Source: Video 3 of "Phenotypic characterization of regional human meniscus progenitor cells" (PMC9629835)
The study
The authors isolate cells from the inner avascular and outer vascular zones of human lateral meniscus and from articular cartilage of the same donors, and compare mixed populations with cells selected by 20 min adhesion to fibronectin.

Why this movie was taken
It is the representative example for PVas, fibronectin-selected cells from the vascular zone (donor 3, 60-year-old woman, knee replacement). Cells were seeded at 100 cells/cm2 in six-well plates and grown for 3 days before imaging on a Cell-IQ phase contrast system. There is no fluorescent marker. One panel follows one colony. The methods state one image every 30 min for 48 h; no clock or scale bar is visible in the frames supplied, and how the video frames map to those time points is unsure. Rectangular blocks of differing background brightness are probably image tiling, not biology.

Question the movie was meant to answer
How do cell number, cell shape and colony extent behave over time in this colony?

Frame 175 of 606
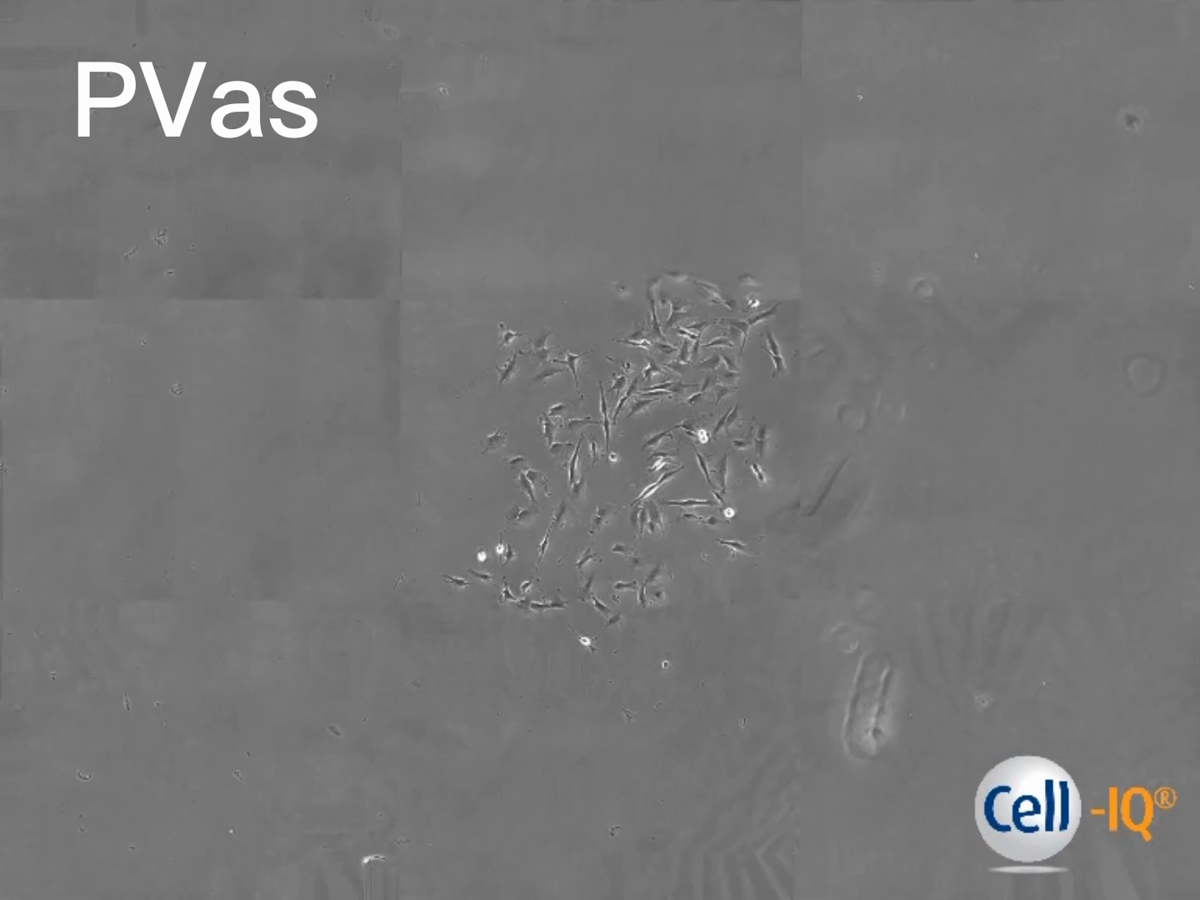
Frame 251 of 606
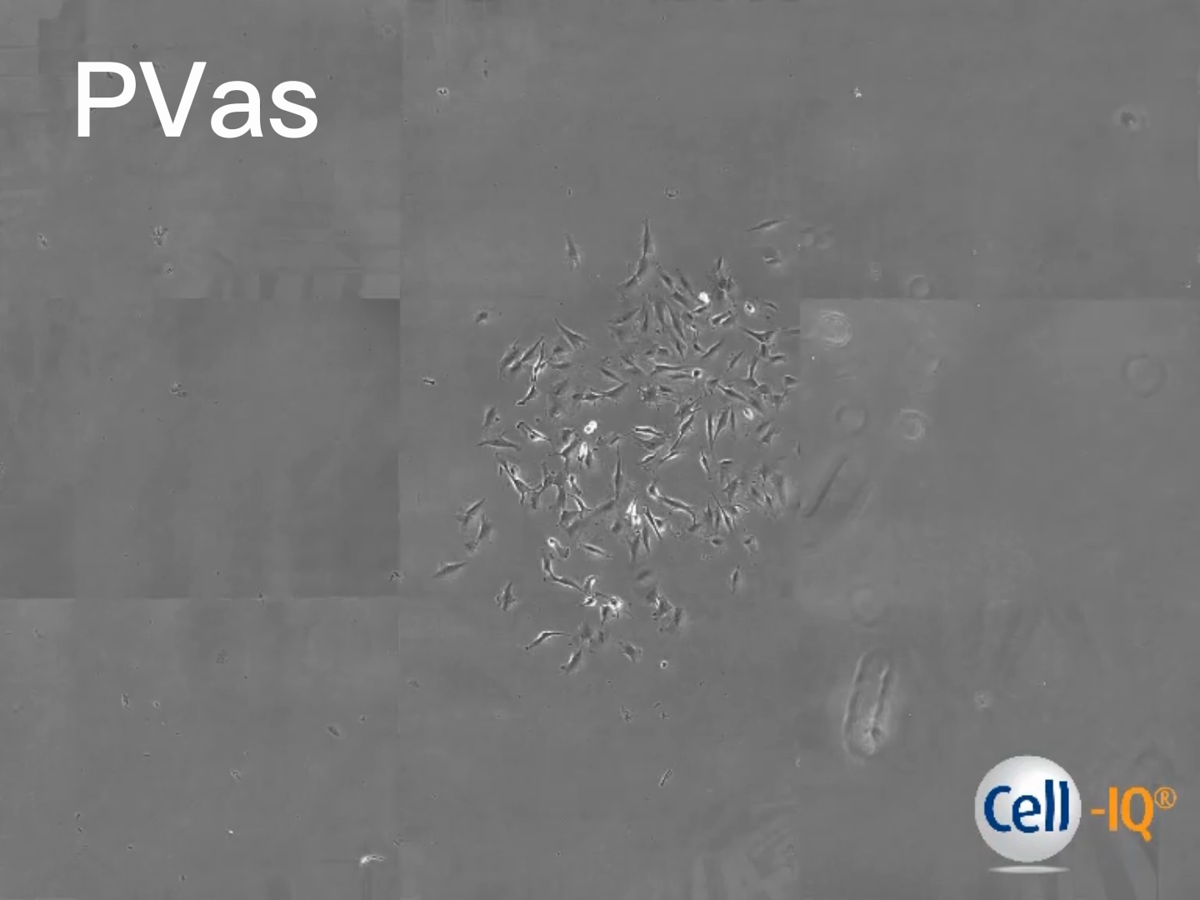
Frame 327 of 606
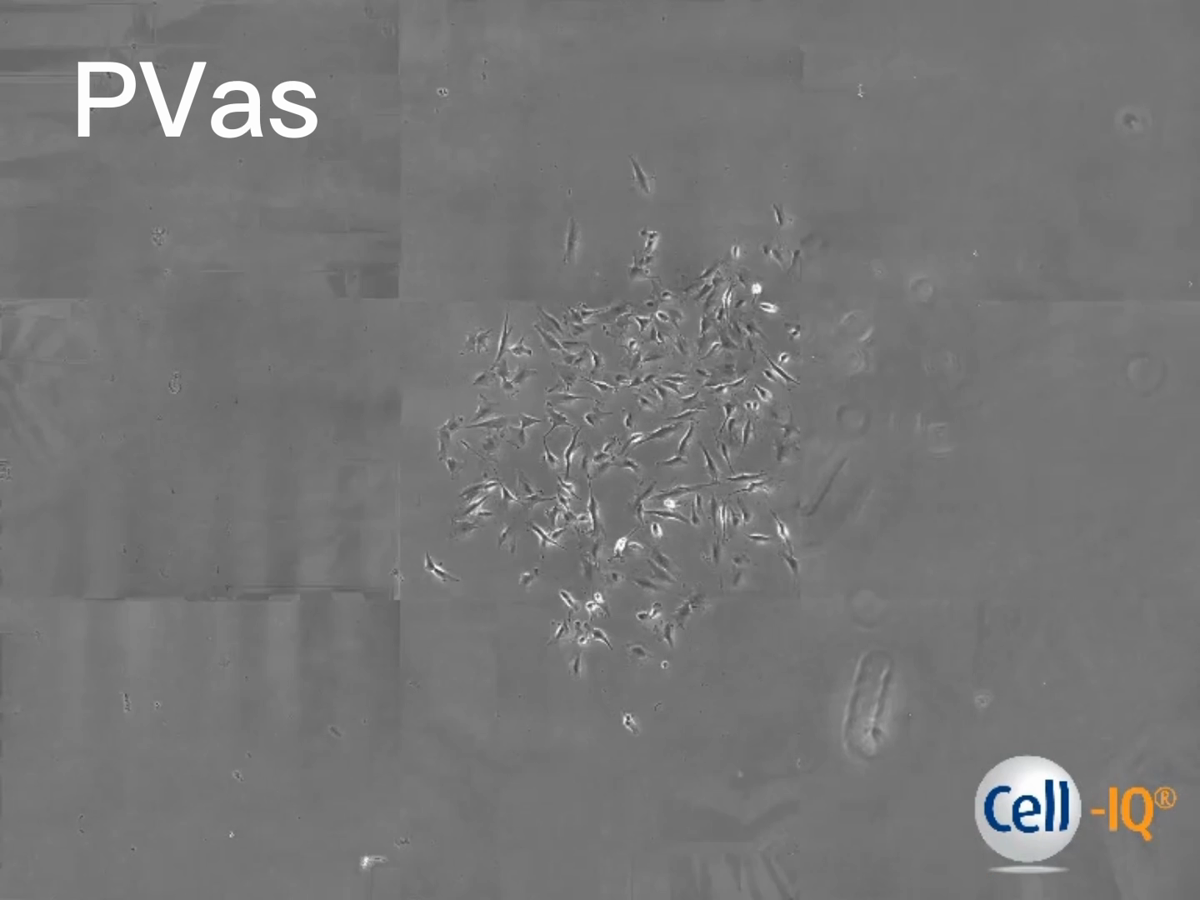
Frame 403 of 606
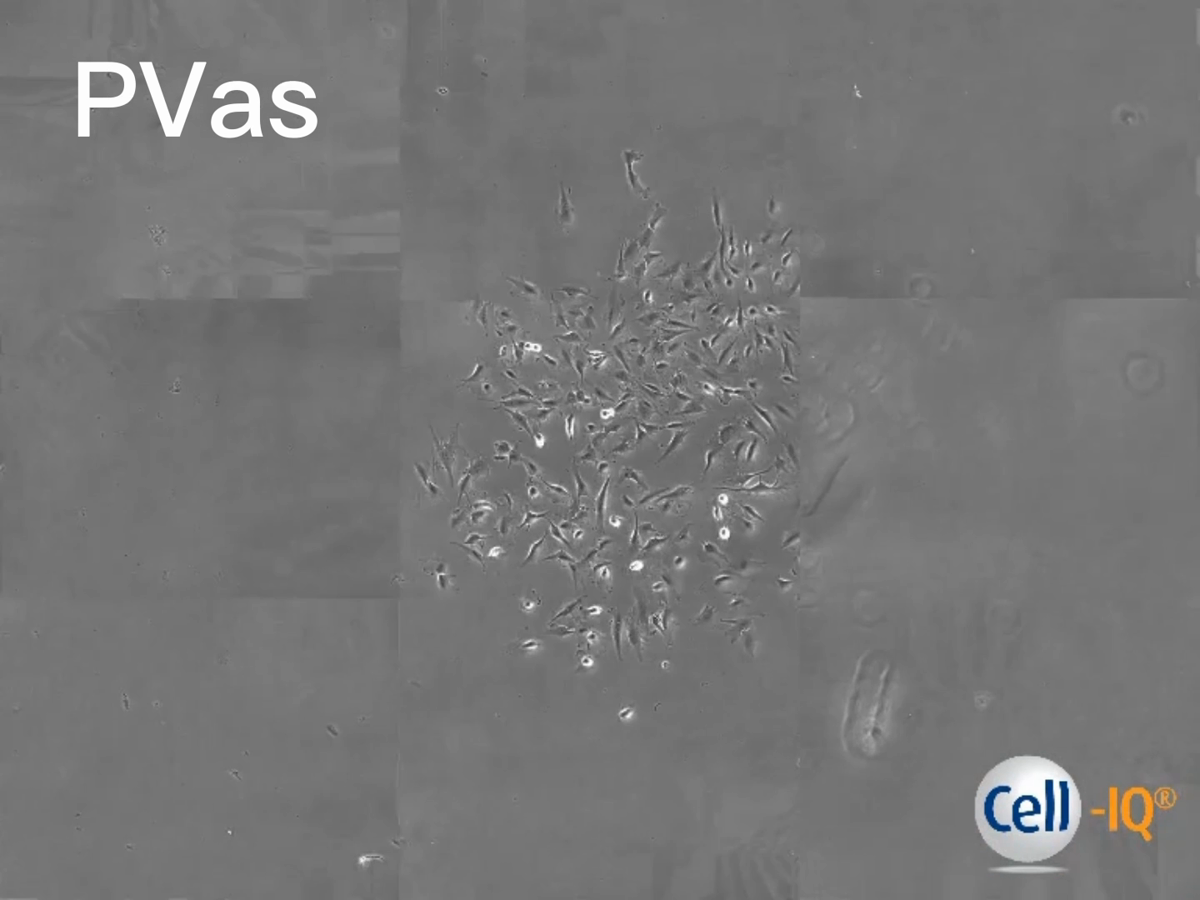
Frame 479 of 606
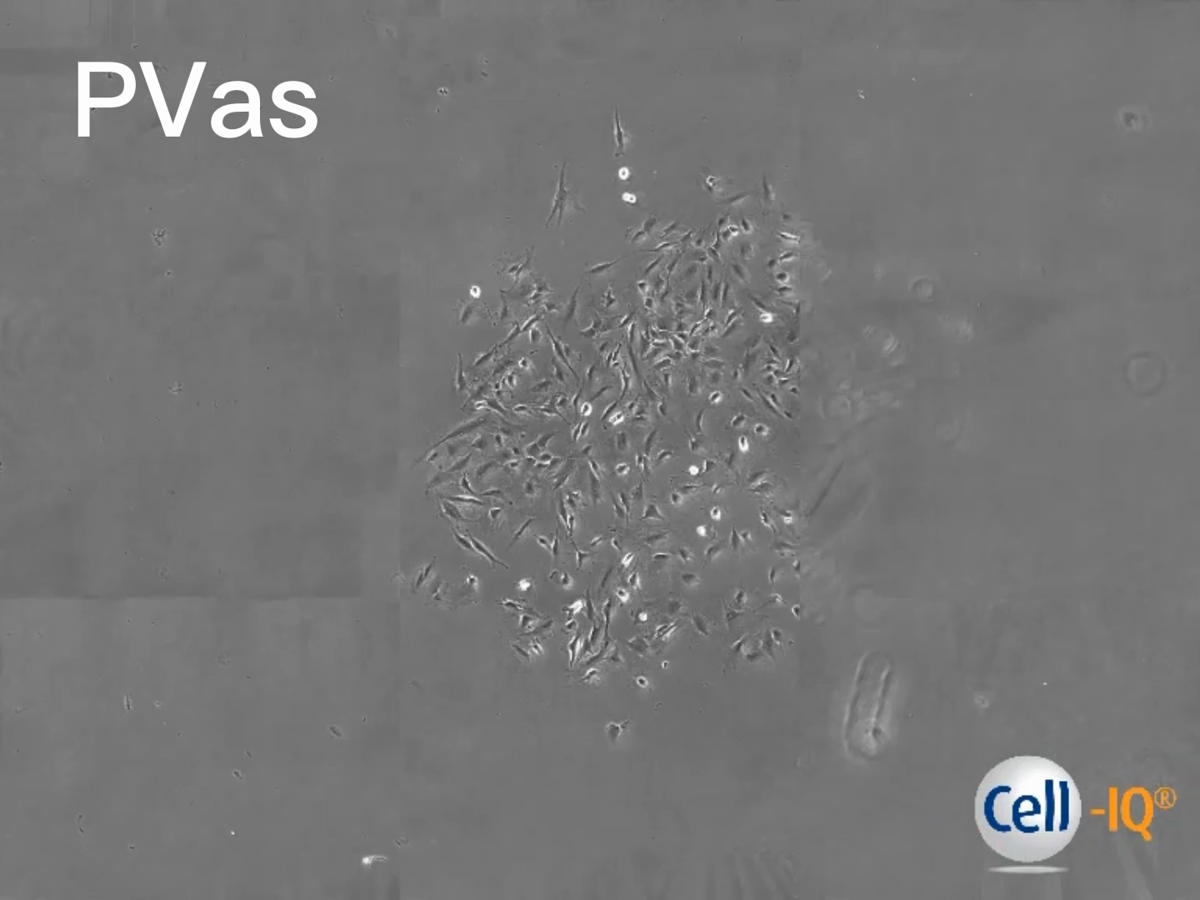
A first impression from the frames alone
Per-cell growth seems to slow while the share of round cells does not fall. Estimated counts in the notes (about 50 at frame 1, 100 at 175, over 200 at 403, 300 at 555-605) fit a nearly constant gain per frame better than a constant doubling time: the first doubling takes about 175 frames, the next about 230, and the last 200 frames give well under one doubling. The round share nevertheless stays at a few per cent. Inference: the colony may be slowing before confluence, with round cells increasingly long-lived and non-mitotic; or cells may be lost unseen; or late cells may be undercounted through overlap and crossing into the defocused right-hand tile. This qualifies the summary's view that proliferation shows no decline.

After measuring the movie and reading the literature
Growth slowing is partly cells leaving focus
In this filmed colony of meniscus cells the visible count climbs ever more slowly, but an estimate of the cells that crawl into an out-of-focus part of the picture removes much of the late slowing, and whether the remainder is a real change in cell division could not be settled.

What could not be tested comes first. There is no true count of cells in the out-of-focus right tile, no full lineage tracking, and no scoring of deaths. The comparison of births early and late is not significant. Conclusions are limited accordingly.

The colony begins as about 50 spread cells. Visible counts rise from 46 to 336, and doubling time lengthens from about 143 to 281 frames; the bend appears at 3 of 3 detection thresholds. It is not constant gain: a line is better than an exponential only in cell units, worse in log units. Pasted isolated cells were found equally well early and late, though faint stacked cells were not tested.

Cells are seen entering the defocused right-hand tile. Calibrating its moving texture on blurred in-focus cells suggests about 10 hidden cells at mid-movie and 85 near the end. With these added, quarterly doubling times are 149, 192, 219 and 220 frames. After frame 150 growth is near-exponential at the mid threshold, but still bends at the strict one. So much of the late slowing is probably lost cells, and the part that survives best is a fast first quarter.

Births lean the same way without proving it. With period labels hidden, 20 of 30 early and 15 of 30 late brief round events were divisions: 0.28 +/- 0.06 and 0.18 +/- 0.04 per cell per 100 frames. The unscored brief-event rate was flat, which counts against a fall. Unseen loss is not excluded.

Counts bend in 2 of 2 other movies, but PChs slows gradually and PAvas only in its last quarter, without a fast start. Crowding as a cause is untested: the densest third has fewer brief round events, yet the middle third is no lower than the sparsest, and the method biases neighbour counts.

Round share does not fall, as observed. Round time in long tracks rises from 11% to 38%, but through few tracks (2, 1, 5 and 12 new ones per quarter), and the rise is weak per cell. About 8 of 18 displayed long tracks look persistently round, an unblinded reading; whether they divide or die is unknown. PChs shows no such rise.

Figure 4 of the paper already plots near-linear growth for a patient-3 PVas colony without comment, though its numbers do not match this movie. Division in crowded stromal colonies is discussed, with opposing results, in PMC6447157. This is ordinary growth kinetics plus a field-of-view artefact.

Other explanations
All counting artefact, true growth exponential, 20%: at 1.5x hidden cells the mid-threshold late curve is flat or accelerating; but halves ratio is still 0.82 and the first quarter stands out. Real slowing that continues before confluence, as first written, 15%: the strict threshold keeps late curvature (-0.016), PAvas slows late (328 frames) and PChs keeps slowing; the mid threshold gives 0.000 after correction. Unseen cell loss, 10%: deaths were not scored; the birth ratio (0.66 +/- 0.19) and count-growth ratio (0.55) are compatible, but the error is too wide and birth capture too incomplete to exclude loss. Early chance or semi-synchronous divisions making the first quarter fast: not tested, and would be part of the best reading.

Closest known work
Nearest opened: PMC6447157 (passages), BMSC colony time-lapse; cites reports that proliferation is inhibited at confluence and that edges divide more, finds division continuing in the centre at 67% confluence, and non-dividing cells in 91% of colonies after four days. Same question; different cells and longer culture. PMC6856116 (passages): growth curves of 140 synovial MSC colonies, clustered; no slowing or round-cell test in passages seen. PMC13473582 (passages): lineage-traced BMSC colonies with inactive cells; no round-cell analysis in passages seen. PMC8395239 (passages): fibronectin-selected meniscus progenitors; no time-lapse in passages returned. PMC8831898: not opened. Left as new: only these measured curves and the defocus correction for one meniscus colony.

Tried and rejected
Plain dark-blob counting gave false hits at halos and seams, replaced in checks. First full batch failed to finish. Brief round events per cell were constant (0.21, 0.19, 0.23, 0.22 per 100 frames), which counts against falling births; I rejected it as a birth measure because strips showed many are not divisions, leaving only the non-significant scored sample. Brief-event rates fail in PAvas (5 events of at least 3 stored frames). The first hidden-cell correction gave a halves ratio of 1.03, i.e. no slowing; I replaced it because its early value came from tile flicker, and redid it. My own earlier statements that births rule out large cell loss, and that the other movies show the same bend, were too strong and are withdrawn. No minutes assigned: no six-frame periodicity was found.

